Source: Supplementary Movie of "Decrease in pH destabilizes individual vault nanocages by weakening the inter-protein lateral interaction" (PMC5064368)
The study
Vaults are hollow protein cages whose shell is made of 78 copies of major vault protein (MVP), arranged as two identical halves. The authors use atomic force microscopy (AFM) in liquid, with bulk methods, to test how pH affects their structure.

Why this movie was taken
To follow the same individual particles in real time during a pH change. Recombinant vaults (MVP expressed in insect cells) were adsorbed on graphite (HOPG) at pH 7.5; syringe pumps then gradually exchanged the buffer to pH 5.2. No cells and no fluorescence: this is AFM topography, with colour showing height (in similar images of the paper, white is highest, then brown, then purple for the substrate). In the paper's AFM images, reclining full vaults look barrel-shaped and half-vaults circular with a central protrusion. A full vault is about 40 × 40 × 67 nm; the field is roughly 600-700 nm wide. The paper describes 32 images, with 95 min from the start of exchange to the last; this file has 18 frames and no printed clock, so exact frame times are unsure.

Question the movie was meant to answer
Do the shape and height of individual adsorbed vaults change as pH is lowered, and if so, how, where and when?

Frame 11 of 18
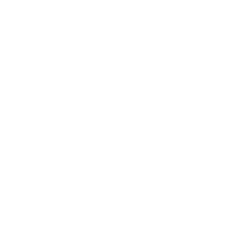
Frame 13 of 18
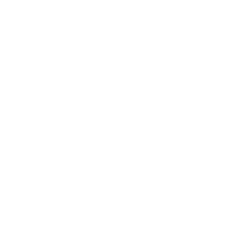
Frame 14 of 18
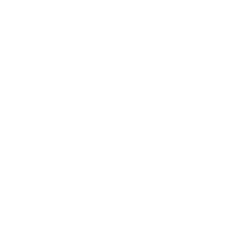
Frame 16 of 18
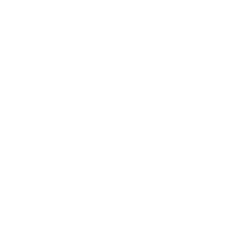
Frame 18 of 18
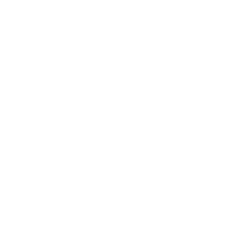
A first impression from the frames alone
Both barrels' last remnants lie near the old midpoints, as if both ends were lost and the waist region survived. In frame 18 each barrel is a compact lump about half its earlier length. By eye, using the unchanged cluster at the field margin to allow for drift, both lumps sit close to the centre of the earlier outline. A surviving half-vault left in place should sit about a quarter of a length to one side. The lower remnant has low bits beyond it on more than one side. The upper barrel lost one end from frames 12-13 and the opposite tapered end by frame 18, so the remnant is not simply the half that had stayed tall. If real, caps and shoulders fail before the waist, opposite to the simple picture of two halves parting at the waist. This revises the notes, which treated the upper remnant as a possible half. A remnant that slid or pivoted would look similar, and only one frame shows this state.

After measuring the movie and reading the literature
Collapsed vault remnants do not reveal surviving waists
In the last low-pH image two of two neighbouring protein barrels have shrunk to lumps a little off their old midpoints, but blur from the AFM tip and uncertain alignment mean the pictures cannot show which part of the barrel was left.

First, what could not be tested. Waist survival needs raw heights, the scans just before frame 18, a marker of waist or cap, and more barrels. None is available. The three tests possible here were registered position, comparison with a modelled half or centre, and movement; none establishes the claim.

What is seen: 2 of 2 barrels become compact lumps about half their apparent length in one frame. All five measured particles shrink, including a half-vault. The authors print this frame as the collapsed 95-min state.

Position. Registered on the stable cluster, the upper lump spans -0.32 to +0.15 of the old length and the lower -0.13 to +0.35. Their extents are centred 0.08 and 0.11 off the midpoint; area centroids are 0.04-0.12 off, depending on the reference frames. Landmarks disagree by about 3 px, so these offsets are close to the error.

Comparison. The first reader expected a half-vault to lie a quarter-length off centre. Tip broadening reduces that: with about 2.15 nm per pixel (my estimate from the scale bars) a 67 nm barrel looks about 120 nm long, and a modelled low half lies only 0.10-0.13 off centre. In both barrels the inner edge fits a half and the outer edge fits a centred piece. Position cannot choose between them.

Movement. My first draft argued that the remnants had rearranged. The added test weakens this. Bright centres shifted in both barrels, but also in two of three comparison particles. The lower lump shows almost no local brightening at the best alignment; the upper shows some, within registration error. The paper plots the lower barrel rising from about 12 to 17.6 nm, yet in the movie it gets dimmer. Rearrangement is possible, not shown.

Context. The height plot implies several scans, about 15 min, omitted between frames 17 and 18 (inference). By eye, the fast-exchange repeat has elongated or irregular end states. Two of three profiled upright vaults keep their full 70 nm at pH 5.2, so loss of both ends is not general. The authors find barrel and shoulder contacts weakening, strong caps and no parting into halves; recent cryo-EM finds the waist the most distorted region.

Judgement (inference): unidentified collapsed remnant about 63%, partial half 25%, waist survival about 10%, artefact 2%. Cause and order of loss are untested. The finding adds little beyond the paper's 'collapsed' and 'no split into halves'; the claim covers two barrels in one frame and no wider group.

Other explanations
(a) One half-vault, perhaps without its cap tip, stays in place; about 25%. FOR: in a tip-broadening model (67 nm barrel, 15-30 nm tips) a 17 nm-high half has its centroid only 0.10-0.13 of the APPARENT length off centre, spanning -0.41/-0.44 to +0.14/+0.18; inner edges fit in 2 of 2 (+0.15, 0.13). AGAINST: outer edges (0.32, 0.35) fall short of a full half in 2 of 2; some centroid offsets (F3 0.04) are below the half prediction; the paper argues against opening into halves.

(b) The finding, ends fail and waist survives; about 10%. FOR: outer edges fit a centred 34 nm segment (±0.29-0.32) in 2 of 2; offsets are small and reach zero at an extreme of the drift grid; F5 has low bits on several sides. AGAINST: inner edges reach only half the predicted distance in 2 of 2; the half-vault expectation it was judged against was too large; the paper ranks cap contacts strongest and barrel weakest. Fig. S2 shows 2 of 3 profiled upright vaults still 70 nm tall at pH 5.2 and the third at 51 nm, so loss of both ends is not general; upright vaults may behave differently.

(c) Drift or scan artefact as the whole explanation; about 2%. Cannot cause the shrinkage, but can move the offsets. Frame 17 has stretched lines over the top of F3.

The model uses an ellipsoid-like shell, assumed tips and no compression.

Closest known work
PMC5064368 (source, opened) is nearest: same particles, same collapse, same 'no split into halves'; it differs in ranking the cap strongest and barrel weakest. What is left as new is only the measured axial position of two remnants in one frame, which does not identify the surviving part.

PMC13347060 (passages opened): human vault cryo-EM and simulation; distortion is most prominent at the waist and protonation of waist contacts is a suggested cause of pH destabilisation. It cites Guerra et al. for opening that begins at the waist (not itself opened). Differs: no AFM, no acid end state; points to a weak waist.

PMC7618893, PMC2229873, PMC6883049 (abstracts only): vault structures; pH-driven ferritin disassembly by AFM. The source's refs 15-17 and 25 were not found by the searches and not read. I found no paper reporting waist survival, within a limited open index.

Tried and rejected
Rejected from my first draft: that the F3 remnant sits on an end that had already sunk, and that shifted bright spots show rearrangement. Comparison particles F2 and H6 shift too, and local brightening is within registration error. The F5 height rise is no longer used as evidence because movie colour disagrees. Registration on step edge and side debris was less reliable than on the cluster. Automatic outlines failed for F5 in frames 4 and 7 and F3 in frame 5 and were not used. Not runnable: raw height maps, scans at 83-92 min, labels at waist and cap, a larger set of barrels.

